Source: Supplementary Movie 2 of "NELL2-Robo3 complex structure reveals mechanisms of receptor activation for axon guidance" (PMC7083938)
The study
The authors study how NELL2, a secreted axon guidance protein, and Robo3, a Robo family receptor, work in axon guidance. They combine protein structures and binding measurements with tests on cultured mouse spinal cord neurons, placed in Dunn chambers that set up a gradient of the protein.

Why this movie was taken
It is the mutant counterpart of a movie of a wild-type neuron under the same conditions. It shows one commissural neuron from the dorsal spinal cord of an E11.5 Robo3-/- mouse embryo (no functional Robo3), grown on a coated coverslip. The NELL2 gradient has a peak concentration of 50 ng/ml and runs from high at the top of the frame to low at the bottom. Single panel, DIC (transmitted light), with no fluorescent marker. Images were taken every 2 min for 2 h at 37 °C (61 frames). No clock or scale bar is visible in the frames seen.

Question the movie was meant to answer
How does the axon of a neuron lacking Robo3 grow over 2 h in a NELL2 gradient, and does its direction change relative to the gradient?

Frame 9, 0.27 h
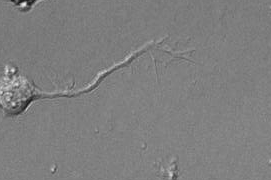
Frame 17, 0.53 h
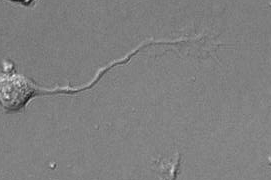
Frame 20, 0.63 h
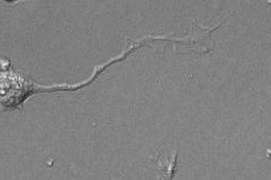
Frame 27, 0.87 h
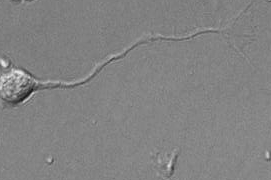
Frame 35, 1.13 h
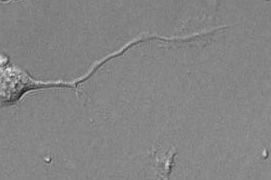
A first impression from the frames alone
Arriving filopodial zones seem to erase the previous leading process, whichever way it pointed, and reopen the choice of direction. Seen: around each of four zone arrivals (about 0.10-0.27, 0.97-1.23, 1.43-1.67 and 1.73-1.87 h), the leading process or tip of the moment is lost and a new set of protrusions replaces it. A slender extension gives way to a fan in the first. A steep up-gradient shaft is lost in the second, and an up-gradient tail in the third. The long down-gradient process shortens in the fourth. Net outcomes differ: fan without shaft loss, two retractions, then a fast advance. Established: in cultured hippocampal neurites, growth cones retract toward arriving actin waves (PMC5741660), and growth spurts after arrival have also been reported (PMC4805541). Inference: a wave may act as a direction reset, clearing both up- and down-gradient choices. In a neuron without a repellent bias the next choice would then be close to random. This goes beyond the reported retraction and regrowth, because it links waves to steering accuracy.

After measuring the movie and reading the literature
Axon tip pulls back at shaft waves
In one cultured mouse axon the tip pulled back around 3 of 4 waves of fine protrusions travelling along its shaft, as known in other neurons, while tip direction changed no more at wave arrivals than at other times, though this test could have missed a modest effect.

First, what went against the idea under test. If wave arrivals reset direction, headings should change more at arrivals. They do not: the farthest protrusion turns 19.8 deg per step at arrivals (14 steps) and 18.8 deg outside (37 steps), with jumps above 30 deg in 2/14 and 7/37 (p=0.45). The test is weak: it would detect an extra 60 deg jump per arrival 66% of the time and a 30 deg jump only 25%. It makes a large reset unlikely and leaves a modest one open. Actin, cause and NELL2 dependence could not be tested.

What is seen, in one Robo3-/- neuron, is four bands of fine protrusions travelling along the shaft to the tip. The film has no repeated frames and drifts slowly. Around 3 of the 4 waves the shaft end pulls back by 10-17 um; around wave 4 by about 3 um. Six of seven large backward steps fall in wave approaches, against one without a wave (p=0.04, windows set afterwards). In waves 2-4 the loss begins with the front still 9-23 um away; in wave 1 it coincides with contact.

This is the behaviour published for hippocampal neurites: the tip retracts towards an approaching actin wave, merges and re-advances. A commissural axon doing so is a modest extension.

"Erasure" is too strong. A forward tail survives wave 2, and at wave 4 the forward stub that later extends was already present beside the down-gradient process. Shaft heading is kept in 3 of 4 waves; wave 1 is followed by a 28 deg bend. Equal losses occur without a wave: a 17-19 um down-gradient process at frames 25-27 is gone or much reduced by 28-29. In the reader's favour, smoothed protrusion heading differs before and after all four waves, but those windows were picked by eye and have no control.

The wild-type movie shows no clear travelling wave on its short shaft, so nothing wave-linked repeats there, though its prongs turn over as quickly.

The source paper compares only the 0 h and 2 h images, in Figs. 1, 4 and 7 and Supplementary Figs. 1 and 6, and the passages read do not discuss the course between.

The observation is partly right, the direction-reset reading is not supported, and the remaining effect is already known. A narrower idea, that waves trim recent sharp deviations while keeping the shaft's course, rests on two hooks in one cell and is contradicted by wave 1.

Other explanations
1. Direction reset by waves (first reader). For: a 28 deg bend after wave 1; protrusion heading differs before and after all four waves in hand-picked windows; hooks lost at frames 32 and 47. Against: no excess heading step (p=0.45), shaft heading kept in 3 of 4, equal loss without a wave. Power is only 25% for a 30 deg effect and 66% for 60 deg. About 10%.
2. Pullback independent of waves. For: it starts 9-23 um ahead of the front in waves 2-4; one wave-free backward step; p=0.04 is marginal and post hoc. Against: 6 of 7 large backward steps fall in windows covering 40% of steps. About 10%; likely for many individual prongs, including the wave 4 down process.
3. NELL2 acting through another receptor. Against: prongs are lost both up- and down-gradient and mutant axons average about no turn. Not tested: no NELL2-free movie of this genotype. Under 5%.
4. Drift, focus or splice artefact. Against: checks. Under 2%.

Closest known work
Nearest: PMC5741660 (opened): hippocampal neurites; the growth cone retracts 15-20 um towards an approaching wave, merges and re-advances; waves refresh filopodia. Same sequence and scale. Differs: actin label, many neurites, no guidance gradient or heading measurement in the passages read.
PMC5372798 (opened): tip retracts as the wave leaves the soma, grows on merging. Differs: hippocampal neurons on stripes.
PMC4805541 (opened): growth spurt after wave impact; fluctuations let neurites explore. Differs: choice between neurites, not headings.
PMC13538037 (opened): a somatic actin wave retracts neurites, then one extends. Differs: cortical, before polarity.
PMC12457675 (opened): actin waves and tip direction on nanoridges; no arrival-linked reset in passages read.
PMC2845293 (Flynn 2009) attempted, not available.
Left as new: only the cell type and setting (one Robo3-/- spinal commissural axon in a NELL2 gradient) and a negative, low-power heading test.

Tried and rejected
Debris template tracking gave poor early matches, so drift came from a bead. The kymograph near the tip is contaminated by growth cone prongs, so contacts and shaft ends were hand-marked by one unblinded rater. The wave 2 tip reaches the frame edge at about 30-32. In multi-prong frames (11-16, 24-29) the choice of prong drives some jumps; leaving them out changed nothing. Frames 1-4, 32 and 59-61 are out of the heading test; 1-4 and 59-61 are out of the pullback test. WT waves were sought by eye only. Not possible here: labelled actin, more mutant neurons, NELL2-free controls. No search found a wave-linked steering study, weak evidence of absence.

